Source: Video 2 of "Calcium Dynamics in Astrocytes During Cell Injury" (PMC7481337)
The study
The authors use a short-pulse femtosecond laser to kill a single cultured astrocyte (photolysis) and follow intracellular calcium in the undamaged cells around it, comparing an astrocyte cell line and primary mouse astrocytes, and two calcium indicators (the dye Fluo4 and the genetically encoded Salsa6f).

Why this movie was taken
It is the example for primary astrocytes from embryonic (E18) mouse cortex loaded with Fluo4, which is brighter when calcium is higher. Fluo4 labels all cell types in a culture, so not every bright cell need be an astrocyte. Single panel, fluorescence in pseudocolour ("fire": blue/purple dim, orange to white bright). The supplement calls these G/R ratio images, but Fluo4 is a single-wavelength dye, so this is probably plain intensity. The laser is fired at a central cell at time 0. The printed clock runs from -75 to 420 s; 100 frames, about 5 s apart if evenly spaced. Scale bar 10 µm. Identified from file number and supplement order.

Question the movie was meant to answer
Does the Fluo4 signal change in the cells around the targeted cell, and if so when, where and for how long?

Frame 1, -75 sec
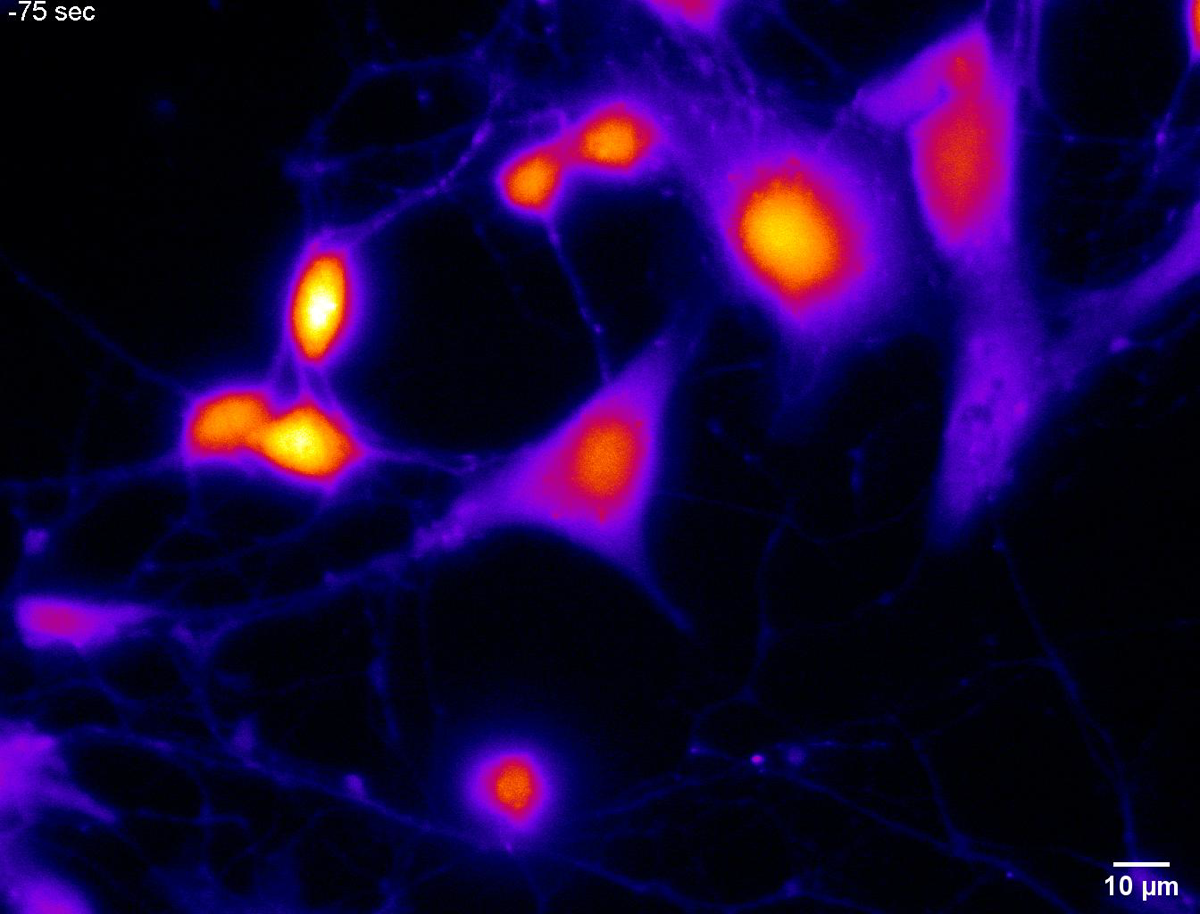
This mixed E18 cortical culture is seen before injury, with its cells intact and a network of fine processes linking them. The broad, flat, spread cells, including the triangular one near the centre and the large one beside it, are probably astrocytes. The small compact bodies giving off thin, beaded neurites look more like neurons or immature cells, though Fluo4 alone cannot settle identity.

Astrocytes normally hold cytosolic calcium near 100 nM by pumping it out of the cell and into the endoplasmic reticulum. ATP acting on P2Y receptors generates IP3, which releases that store, and IP3 can also pass to neighbours through connexin gap junctions. Killing one cell with the laser at time 0 should spill its ATP, so the experiment asks whether surviving cells detect the death through calcium, and whether the signal spreads by diffusion, by contact or both.

The cells are probably near rest, but one frame cannot show whether calcium is steady. Fluo4 is brightest over the cell bodies, especially their rounded, probably nuclear centres, and faint in thin lamellae and processes. Much of that pattern reflects cell thickness and dye loading, so the small bright cells need not have higher calcium; each cell's change from its own baseline is what will count.

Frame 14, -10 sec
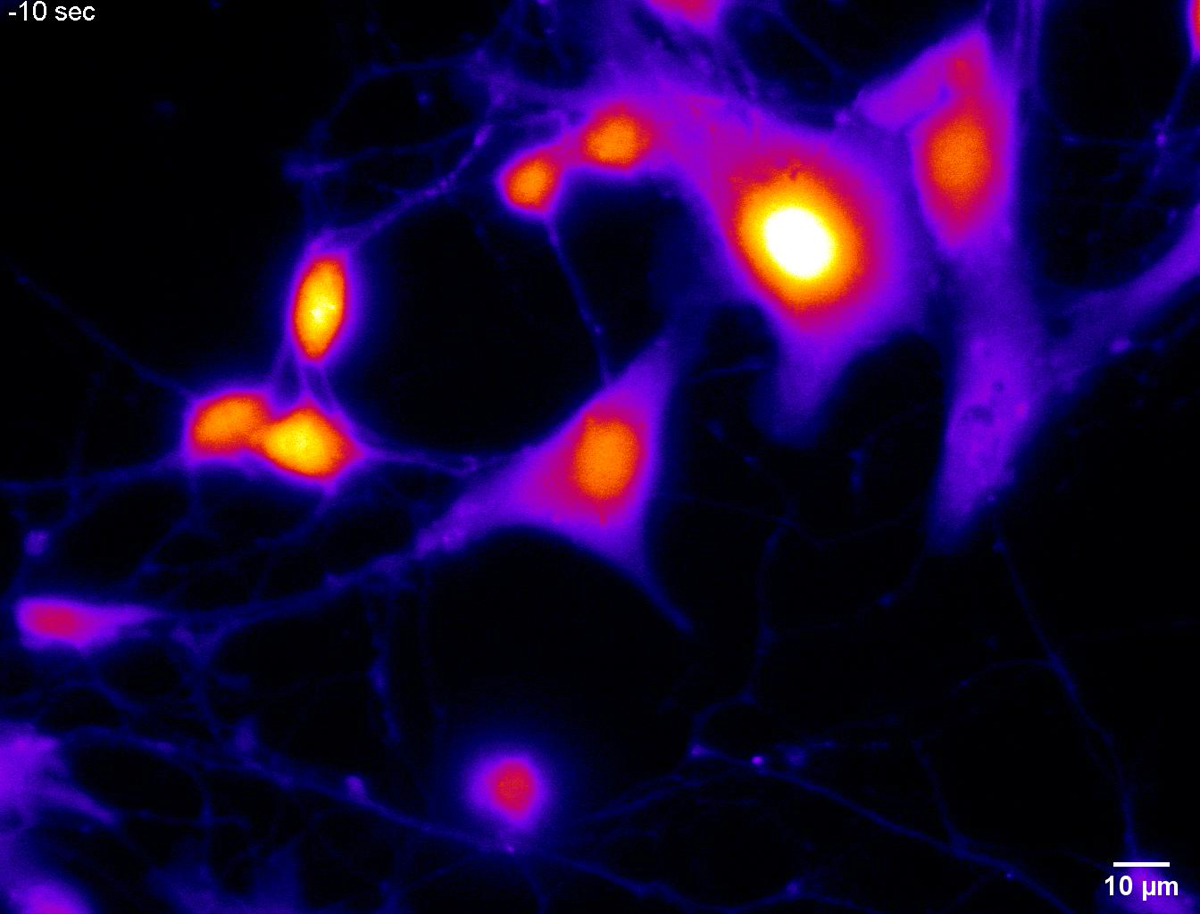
Before any injury, this culture is already signalling. The large, flat probable astrocyte beside the triangular cell holds a steady Fluo4 signal until about -35 s. Calcium then more than doubles in its lamella toward the paired small cells, peaking at -25 s; by -20 s that lamella is already falling while the thick centre climbs into saturation, and the opposite lobe rises last, peaking at -10 s. Half-rise times about 9 s apart across some 48 µm give a wave crossing the cell at roughly 5 µm/s, as IP3-driven release from the endoplasmic reticulum would produce, though calcium entry could contribute.

A cell at the far left edge starts to rise at about -40 s, peaks at -30 s and is back near baseline by -20 s, just when a cell in the far lower right corner steps up. Cells between these three show no comparable rise, so they are probably independent spontaneous events, which are common in cultured astrocytes. The triangular cell and the elongated cell's upper body creep up by little more than a tenth, and several small cells dim a little, perhaps from bleaching. The large astrocyte will therefore enter the injury with calcium already raised.

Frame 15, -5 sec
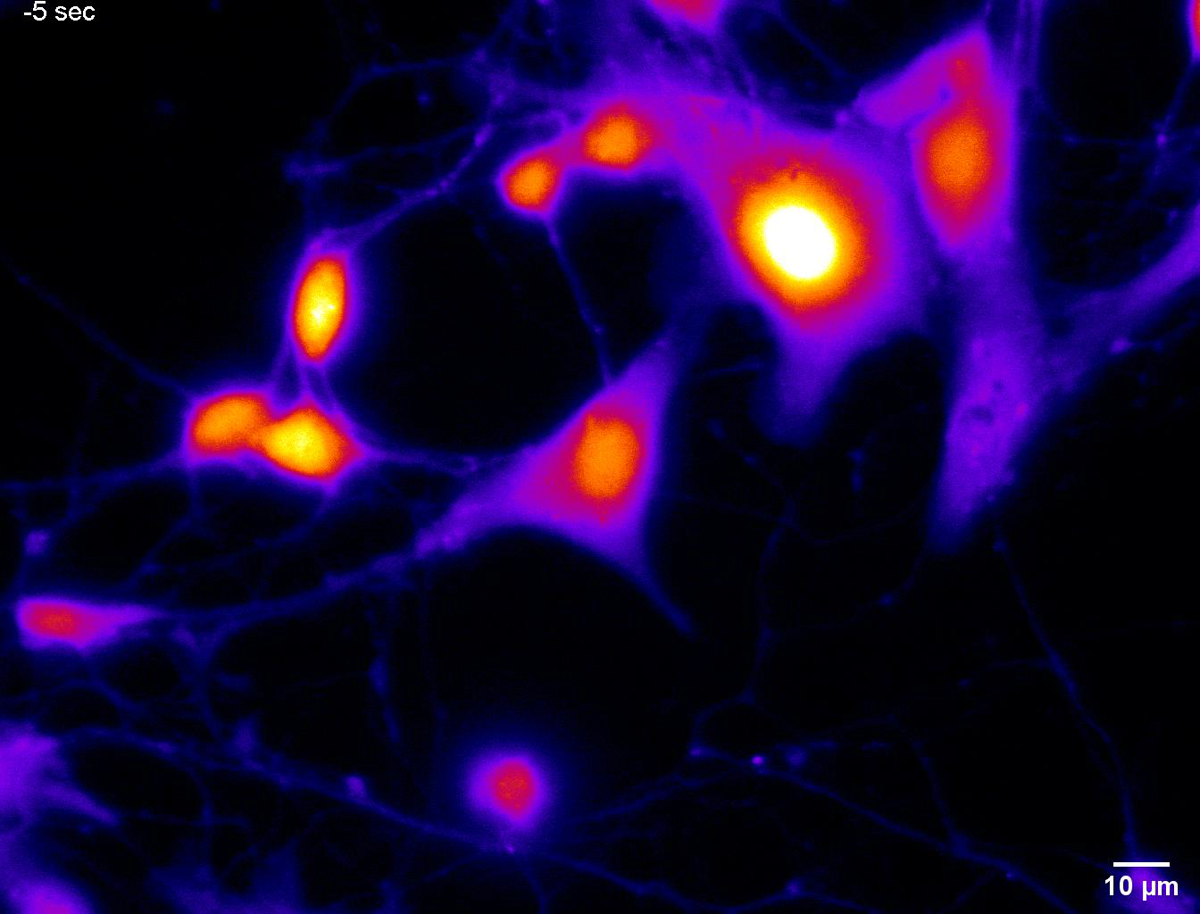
The large astrocyte's spontaneous calcium rise is levelling off, with release and removal now probably close to balance. Its Fluo4 signal still grows slightly over the thick, probably nuclear centre, while the lamella toward the paired small cells, which peaked at -25 s, stays well below that peak and the opposite lobe has just turned down. A centre that lags the thin edges fits calcium diffusing into the nucleus while pumps, which work across a large membrane area relative to volume, clear the lamella first. The centre is at the top of the display scale, so its true peak cannot be read.

The adjoining elongated cell is no more than slightly brighter, so the rise has not visibly crossed to it despite their apparent contact. The triangular cell is also at most marginally brighter, too little to call a response. The last pre-injury baseline is therefore uneven, and the large astrocyte's response to the laser must be judged against a level that is already raised.

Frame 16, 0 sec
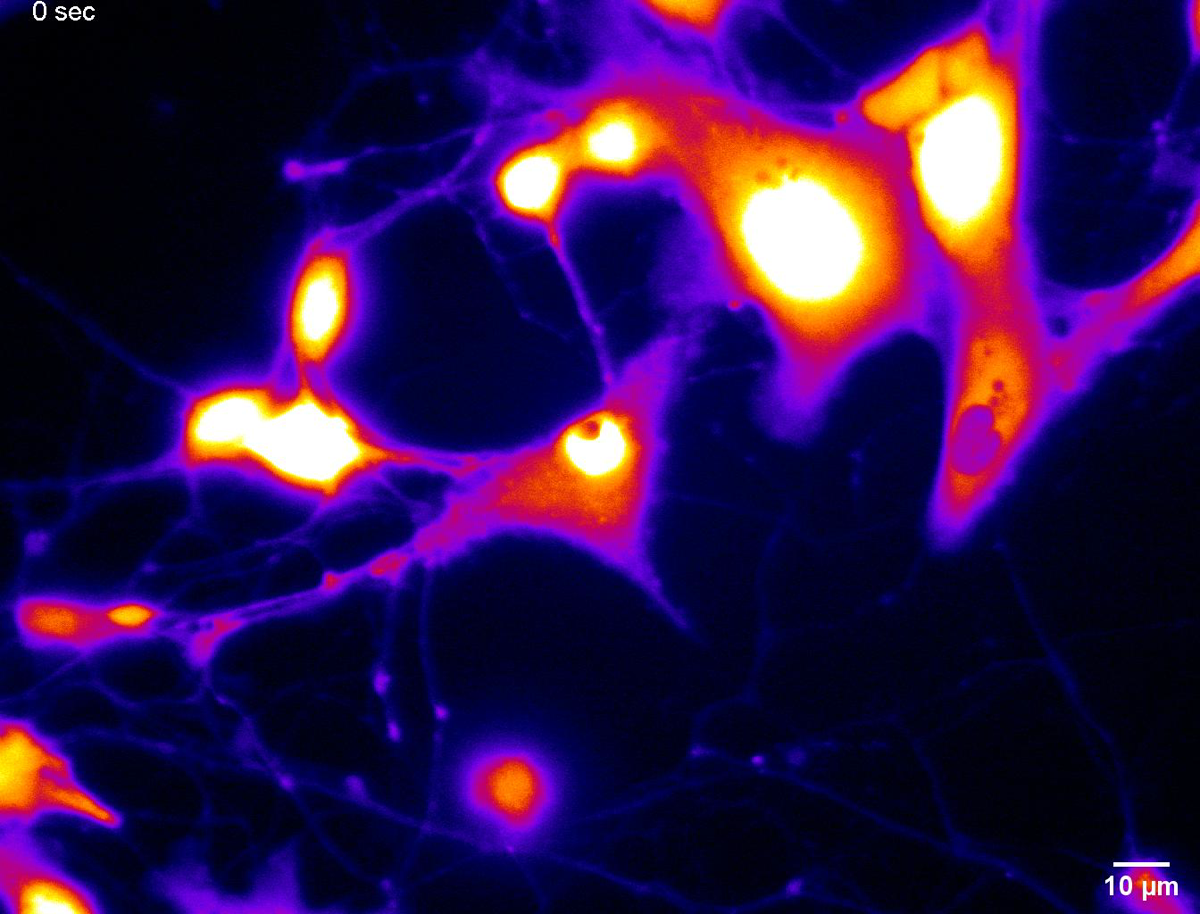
The triangular cell is the laser target, and calcium rises in most cells around it within one frame. Its probable nucleus has contracted, is saturated with Fluo4 signal and now carries a dark pit about 4 µm wide at its upper edge. Calcium is probably flooding in through damaged membrane, but the cell still holds its dye and has not yet emptied.

The large astrocyte's rim gains about three quarters, a jump clearly distinct from its spontaneous event. The lower end of the elongated cell rises nearly threefold, and flat cells at the left edge and lower left corner, 115-125 µm away, rise about fourfold; the paired and clustered small cells saturate. The isolated round cell, about 60 µm away, gains only about 40%, and a cell cut by the field's edge beyond the elongated cell barely changes, so distance alone does not set the response. The background rises far too little to explain this.

If the signal started after the previous frame, it covered more than 100 µm in under 5 s, at least about 25 µm/s. Mechanically triggered astrocyte waves travel at about 9 µm/s through released ATP and 23 µm/s where gap junctions dominate (PMC5640625). ATP diffusion alone therefore looks slow, but gap junctions, a laser pressure pulse or a longer unseen gap between frames all remain possible.

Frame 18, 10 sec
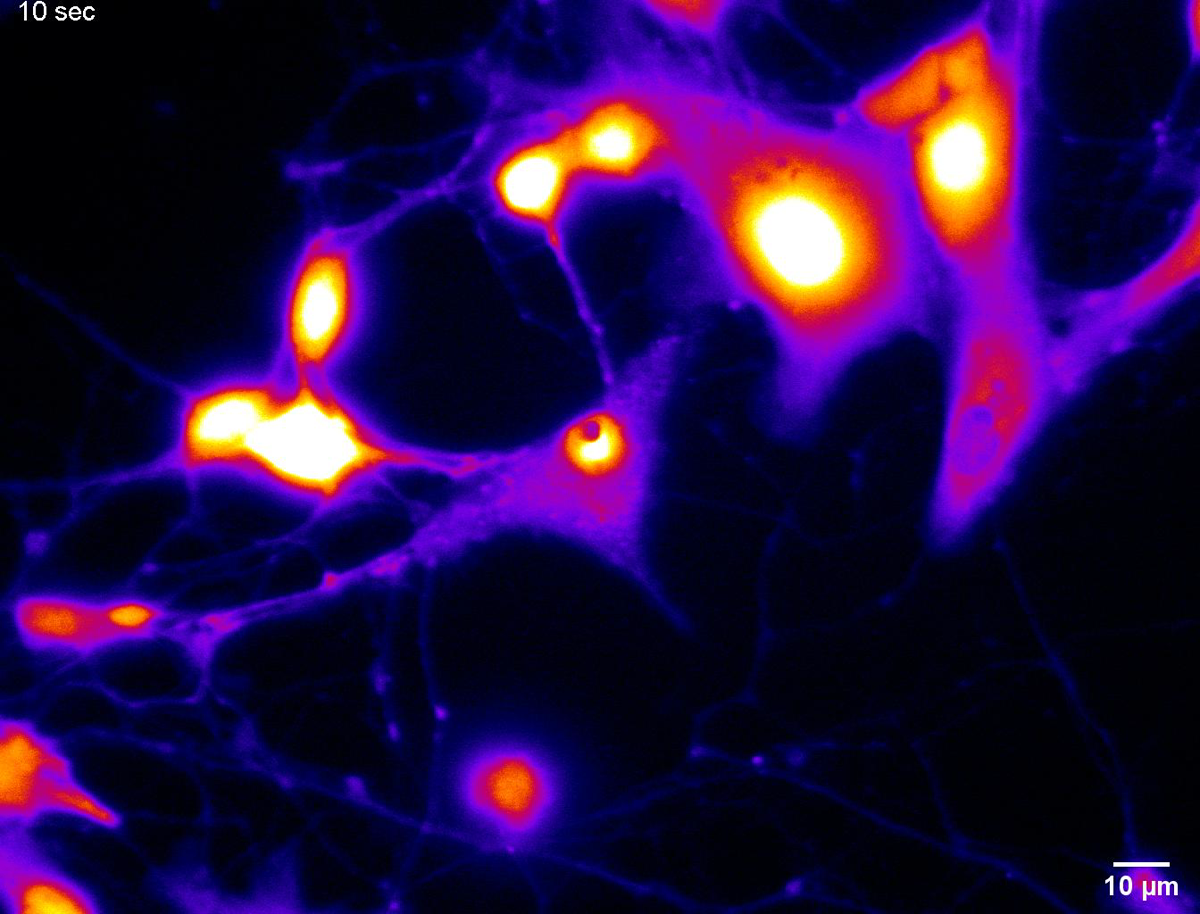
The flat, probable astrocytes are already clearing calcium, so the injury has produced a brief peak in them, with no wave still spreading outward. Fluo4 falls steadily at 5 and 10 s in the large astrocyte and the elongated cell, dropping well down in their thin lamellae while the thick centres stay brighter, which again fits faster clearance where membrane area is large for the volume. SERCA and plasma-membrane pumps are probably outpacing release as IP3 receptors close. The dim oval in the elongated cell's lower end changes less than the cytoplasm around it, so it took little part in the rise.

The clustered and paired small cells stay bright, though saturation could hide a decline; the isolated round cell barely changes, arguing against a general brightness loss.

The target also dims, but probably for another reason: its cytoplasm turns granular and its bright nuclear area shrinks around the persistent pit. Fluo4 is probably leaking out, leaving dye trapped in organelles, rather than calcium recovering.

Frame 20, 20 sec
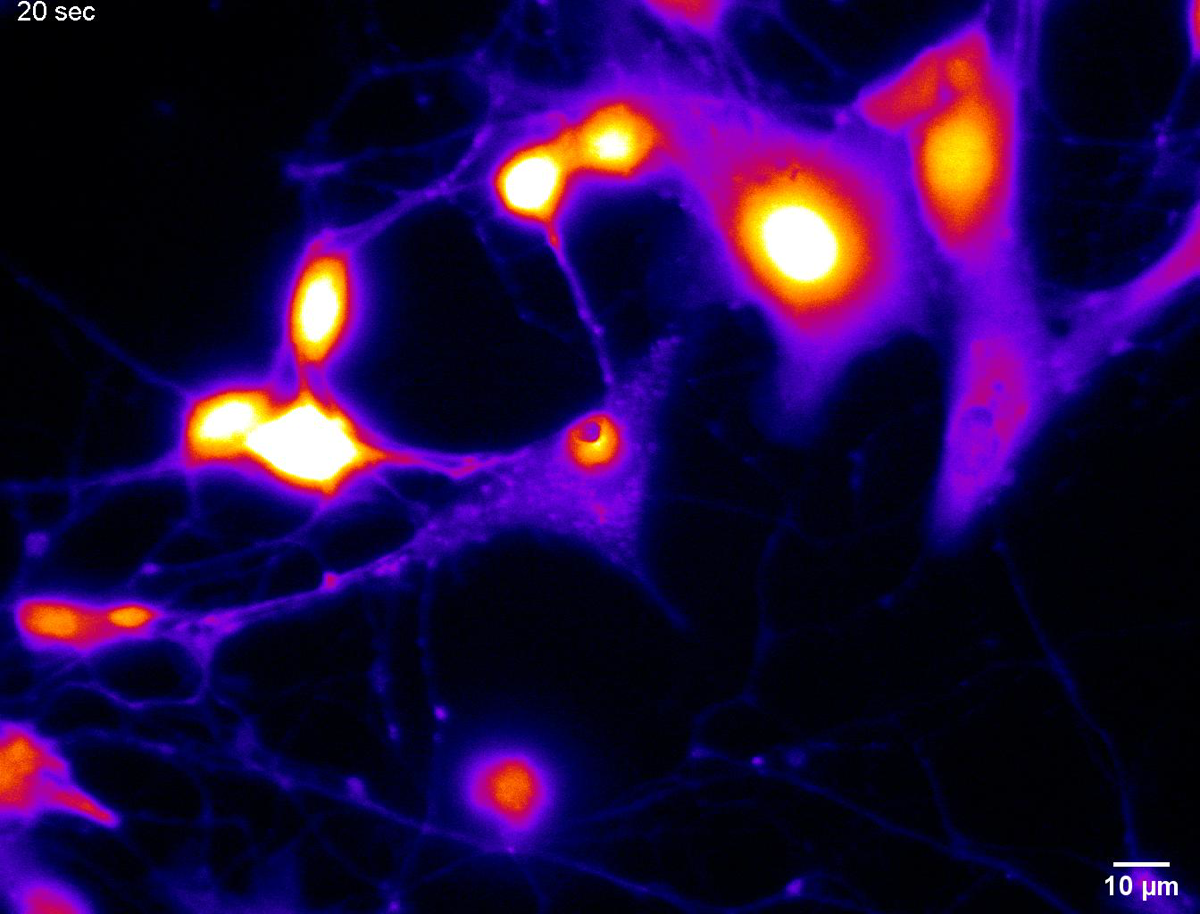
The surviving flat cells keep bringing calcium down, and no new cell joins in, so any ATP still leaking from the target is not sustaining the response. The thick upper body of the elongated cell falls out of saturation by 15 s and dims further by 20 s; its lower end fades too, leaving the dim oval less distinct from the cytoplasm around it. The cell at the lower left corner loses about half its signal, so recovery extends to distant responders. The large astrocyte fades more gradually, and its saturated centre shrinks by about a quarter. Its spontaneous event may have left it with more calcium to clear, though its bright centre may also simply be thicker or hold more dye.

The isolated round cell loses only about 5%, which argues against bleaching as the main cause. The clustered small cells and one of the pair are still saturated, so whether they are recovering cannot be read.

In the target, the nuclear signal now falls sharply around the pit and the cytoplasm breaks into bright grains. This strengthens the case for soluble Fluo4 leaking out, with some dye probably held in swollen organelles.

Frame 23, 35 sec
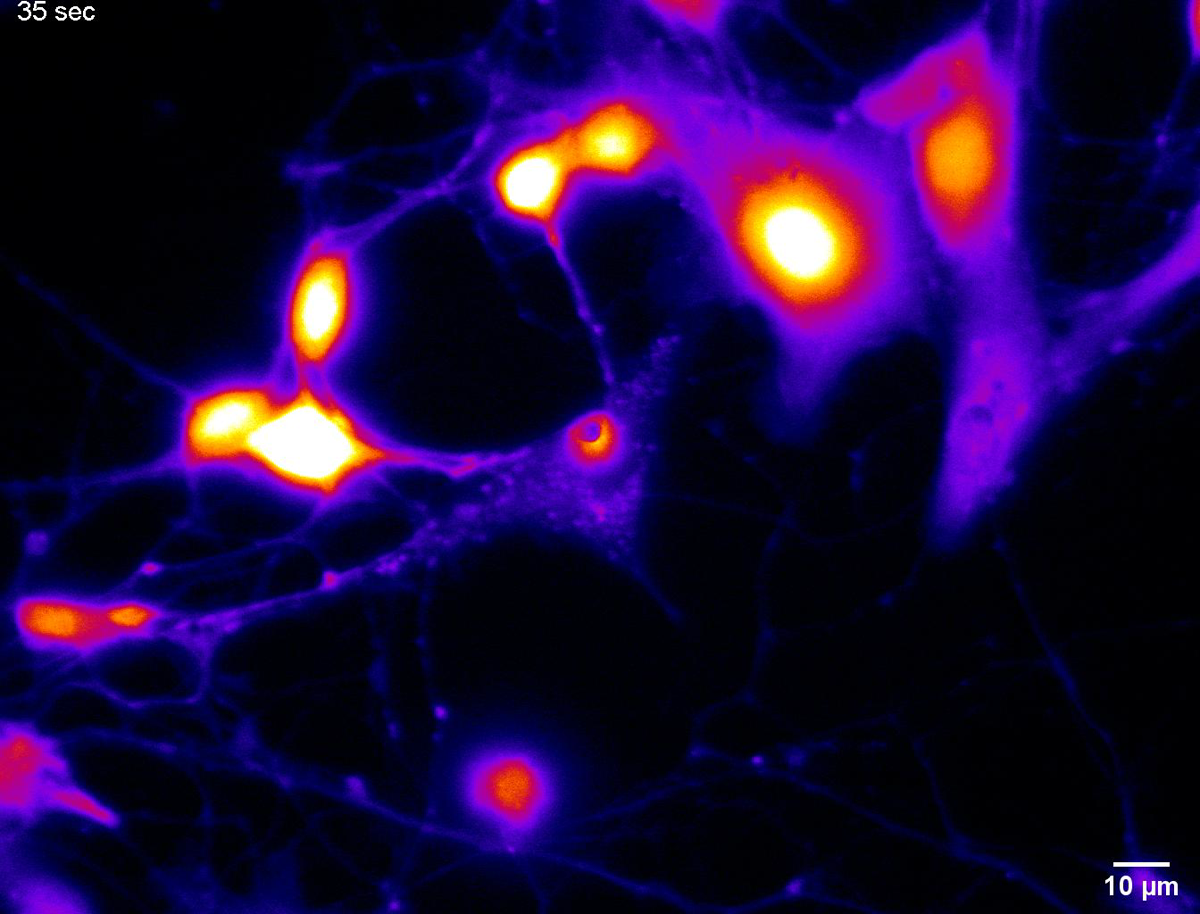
The surviving cells are in the slow tail of their calcium recovery, with no second wave or rebound. Fluo4 drops a little further in the elongated cell's upper body and lower end, and the cell at the lower left corner fades markedly. The large astrocyte's saturated centre shrinks only slightly. Slower removal is expected as calcium nears rest, because pumps have less to carry, and SERCA is probably refilling the endoplasmic reticulum. The isolated round cell also dims slightly, so bleaching may add a little, but the uneven losses still favour calcium clearance.

The elongated cell may really be two overlapping cells: its lower end has an oval resembling a separate nucleus, apart from the thick upper body.

The target keeps losing diffuse signal around its pit, while the grains stay bright and stand out more. It neither rounds up nor visibly blebs, so the picture fits a permeabilised, necrotic cell still held to the substrate. Small cells contacting its processes stay bright with no clear new rise, though saturation limits that reading.

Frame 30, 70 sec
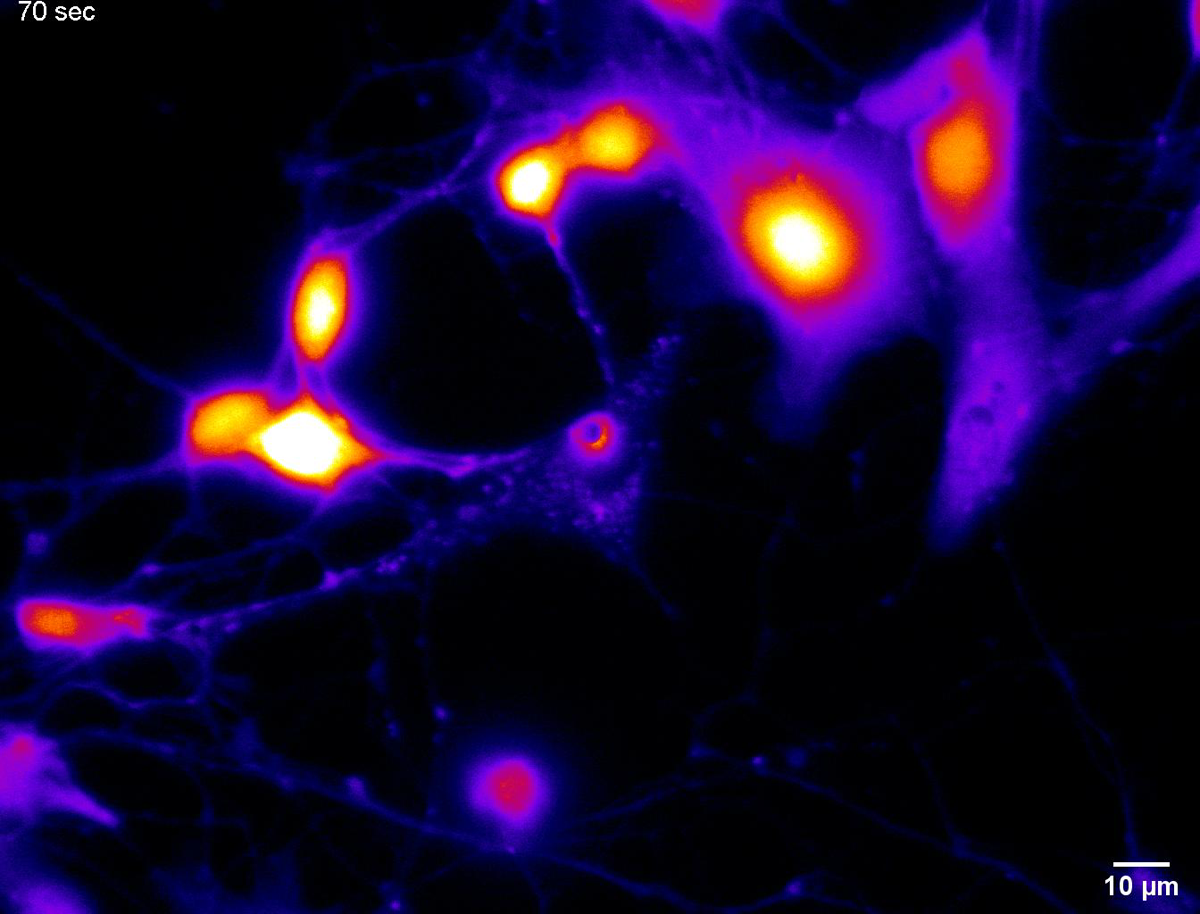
Most surviving cells continue their slow decline, but calcium has turned upward again in the elongated cell. Its thick upper body reaches a minimum at about 45 s, still a little above its pre-injury level, and regains about 8% by 65 s, while a cell cut by the upper edge of the field gains about as much. Over the same time the large astrocyte loses a little more, the probable responder at the left edge and the thin flap beside the elongated cell's upper body keep fading, and the corner cell stays at its pre-injury level. A rise confined to some cells while others fall is probably real calcium, from renewed release or slow entry, and no front links them.

At 70 s almost everything becomes about 13% dimmer in one frame, including distant neurites and the target. Unrelated cells, one of them dead, are unlikely to lose calcium in such synchrony, so this is probably a change in illumination. The isolated round cell fades gradually toward its pre-injury level, by recovery, dye loss or both.

The target shows no recovery: its nuclear signal shrinks to a crescent beside the pit, and its diffuse cytoplasmic signal thins while discrete grains persist. That fits continued leakage of soluble Fluo4 from a dead cell, with some dye held in membrane-bound compartments.

